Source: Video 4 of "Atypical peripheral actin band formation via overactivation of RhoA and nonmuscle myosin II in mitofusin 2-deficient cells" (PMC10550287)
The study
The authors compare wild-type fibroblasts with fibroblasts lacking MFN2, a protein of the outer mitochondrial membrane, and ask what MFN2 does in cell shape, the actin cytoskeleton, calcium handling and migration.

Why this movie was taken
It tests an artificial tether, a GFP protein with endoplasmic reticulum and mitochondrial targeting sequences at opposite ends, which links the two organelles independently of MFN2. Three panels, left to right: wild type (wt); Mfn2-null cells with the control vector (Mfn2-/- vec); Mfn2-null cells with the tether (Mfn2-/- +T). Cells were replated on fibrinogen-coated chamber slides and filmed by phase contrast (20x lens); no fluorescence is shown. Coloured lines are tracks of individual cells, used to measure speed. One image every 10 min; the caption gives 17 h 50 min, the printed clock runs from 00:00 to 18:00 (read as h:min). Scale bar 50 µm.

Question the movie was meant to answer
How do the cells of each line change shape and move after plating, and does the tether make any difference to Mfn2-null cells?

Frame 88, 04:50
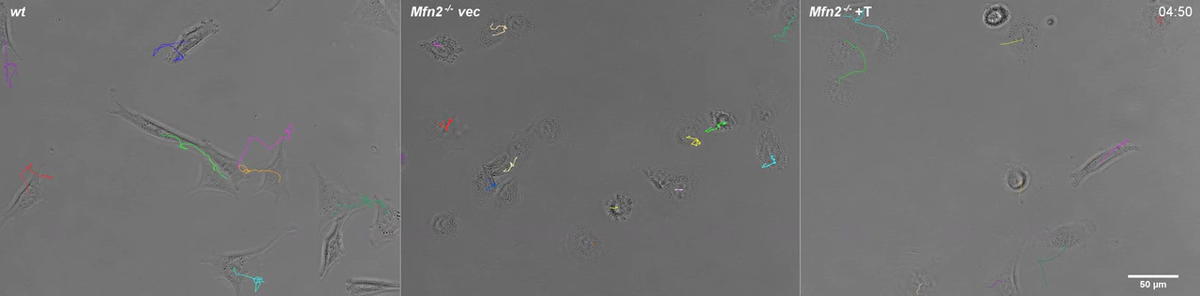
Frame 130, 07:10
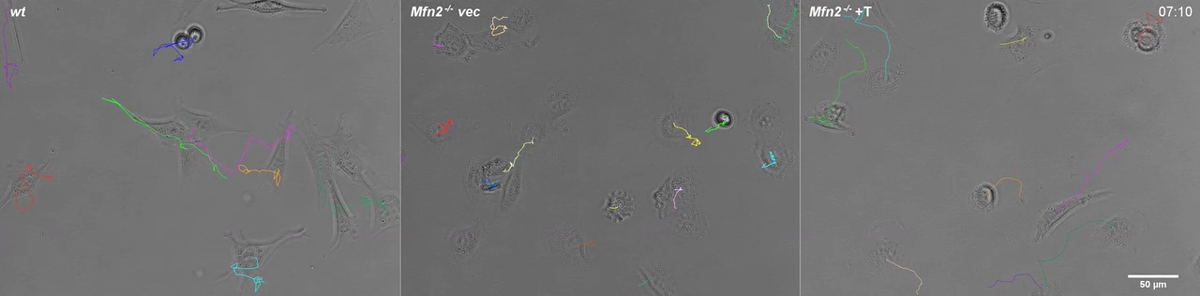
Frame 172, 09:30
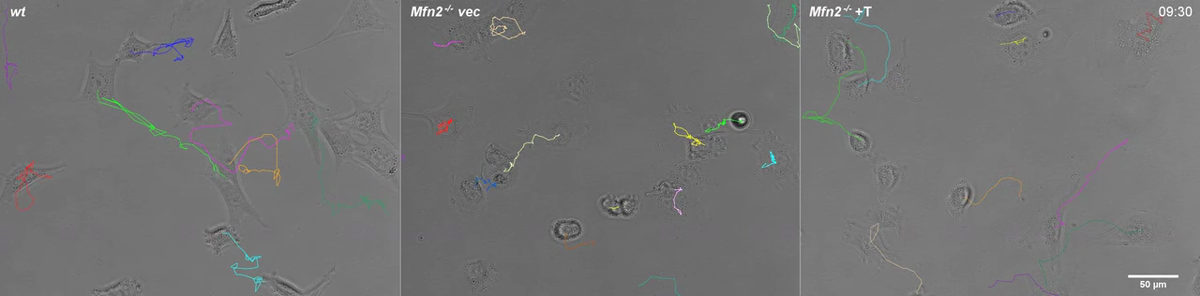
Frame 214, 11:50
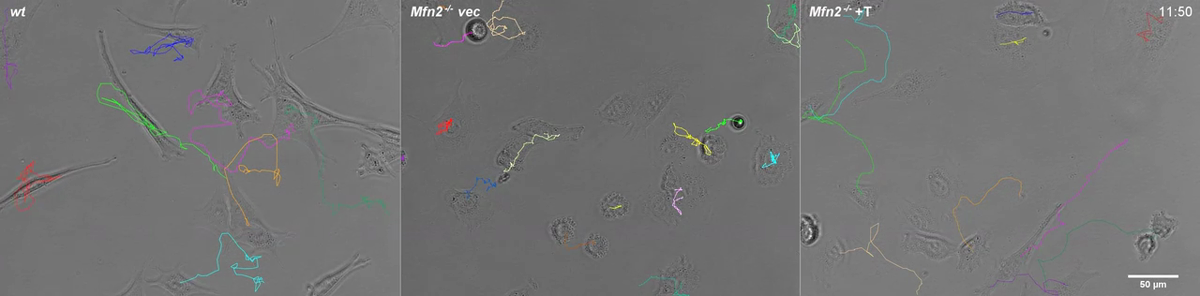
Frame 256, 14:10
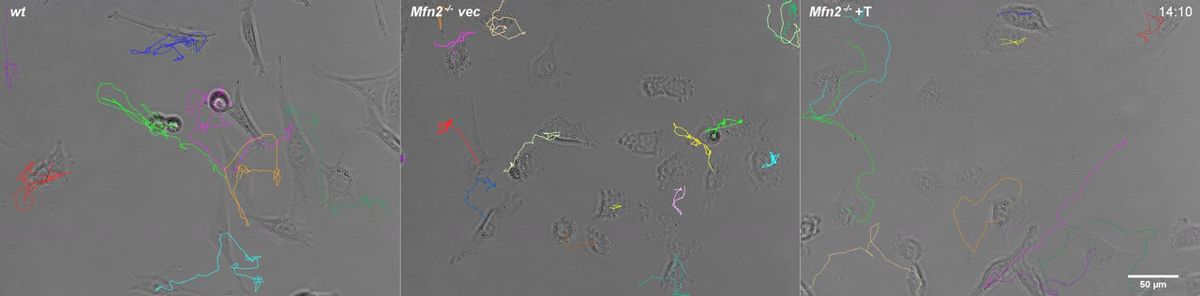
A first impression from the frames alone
A compact tether cell crawls with a dense rear body and thin front, and its path closes into a loop. Seen: the cell keeps a thick, crescent-like body behind a faint margin for hours, travels away on a smooth arc, stretches briefly into a short spindle around 12:40, then comes back and ends near its start. Other tether cells also show thick crescents at 08:10-11:10. This resembles the fan-like crawling known from other cell types, not mesenchymal spindle migration. Inference: motility can return without elongation, so the tether may separate the two defects. A steady turning bias could arise from an off-centre nucleus or asymmetric rear contraction.

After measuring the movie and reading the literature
Barely spread fibroblast crawls, thick end trailing
One barely spread fibroblast carrying the artificial tether crawled for about five hours with its thick part at the back, at about the speed it later had when stretched, but a neighbour was touching it when its path turned back and similar-looking cells appear without the tether.

Two things cannot be tested here: the mechanism, since no actin, myosin or adhesion signal is shown, and dependence on the tether, which appears in this one movie without its GFP.

What is seen is clear, in one cell of one movie. It sits as a sphere for almost four hours, then crawls while still compact: 89 um between 06:00 and 11:00, about 0.30 um/min, aspect ratio near 1.2. Later, as a spindle, it moves at about 0.31 um/min over one hour of hand-placed positions. Its thick crescent trails. With the track line masked, the rear half has more contrast at 35-36 of 36 time points, 34 with the harshest one-sided mask; the same cell as a sphere gives 1 of 15. The crescent rotates with heading and the stage drifts 3 px at most.

The loop is weaker evidence. The outward leg bends one way, but the reversal coincides with contact by a neighbour at 11:00-11:50, before the spindle appears. That is one coincidence, not proof of cause. The cell then divides about one cell diameter from its start. Its own shuffled steps close as well in 11% of simulations, and 7 of 13 tether tracklets turn the same way, which is no bias.

The tether is not needed for similar behaviour. By eye, compact crawling appears in wild-type, vector, Rho-inhibited and AIP-treated cells, in 3 of 5 other movies. Fast compact hourly windows occur in 2 of 10 wild-type, 2 of 26 vector and 6 of 31 tether windows. The dense rear was measured in 1 of 1 wild-type and 3 of 3 vector compact tracklets, but in 0 of 2 other tether tracklets, so I do not call it typical of tether cells.

The wider inference, that the tether separates motility from elongation, is not established. Elongated windows after 3 h are 10 of 60 with tether, 3 of 25 with vector, 27 of 36 in wild type. But my isolated tracklets show no speed rescue in this field (0.111 against 0.136 um/min), unlike Fig. 3G, probably because touching cells drop out. A compact-speed difference (p=0.06) disappears after 3 h.

Fig. 3F draws this track without comment in the passages I read, and I found no shape data for tether cells. Less elongated yet faster fibroblasts and rear-contractile turning models are in print. I rate this real, one cell, of a known kind.

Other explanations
1. The tether restores motility without elongation: about 12%. For: published per-cell speed is partly rescued, while elongated windows (aspect ratio >=2) after 3 h are 10 of 60 tether, 3 of 25 vec, 27 of 36 wt; in tether windows elongation goes with lower speed (rho -0.30, p=0.006, windows not independent; wt 0.03, vec 0.22, not significant). Against: my isolated tracklets do not reproduce the rescue at all: median net speed after 3 h 0.111 tether, 0.136 vec, 0.180 wt um/min. Compact tracklets: tether 0.166 v vec 0.077, p=0.06, n=14 v 12; tether v wt 0.124, p=0.97, n=7. Compact windows after 3 h: 0.126 tether, 0.139 vec, 0.116 tether without this cell.
2. Intrinsic turning bias: about 15%. For: net turn before contact about +180 degrees (+223 on another sampling grid). Against: net counter-clockwise in 7 of 13 tether tracklets; shuffled own steps close as well in 11% of simulations, 7% with random turn signs.
3. Overlay, drift, lighting or identity swap: under 5%; masking, debris, rotation with heading and frame-by-frame following all speak against.
4. A non-expressing cell: untestable, no GFP.

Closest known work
Nearest opened: PMC10550287 (source; passages and figures read): same cell's track, speed rescue; no compact mode or rear body described in passages read. PMC8880509 (opened, passages): less elongated, less spread fibroblasts migrate faster; shares the shape-speed separation, differs in oncogene-driven cells with no MFN2 or tether. PMC5705165 (opened, passages): contractile model in which myosin at the rear gives straight or circular paths; shares rear-and-turning logic, differs as keratocyte theory with rotation radius near cell size. Not opened, search abstracts only: PMC3086868 (adhesion and keratocyte shape), PMC5863766 (rear- or front-driven initiation), PMC7491649 (MFN2 in neutrophils). Left as new: only the description of this one compact, rear-dense tether cell.

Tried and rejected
Whole-panel drift registration: unreliable, replaced by debris template. Automatic outline after 10:40: lost, replaced by hand. Population segmentation: touching and faint cells merge or drop out; wt elongation is detected (27 of 36 windows), but published speed rescue is not reproduced, so its speed comparisons are weak. Common turning direction: none (7 of 13). Tether-specific compact speed: p=0.06, gone after 3 h. Rear density as a general tether feature: 0 of 2 other tracklets. Overlay line as cause of the dense rear: rejected.

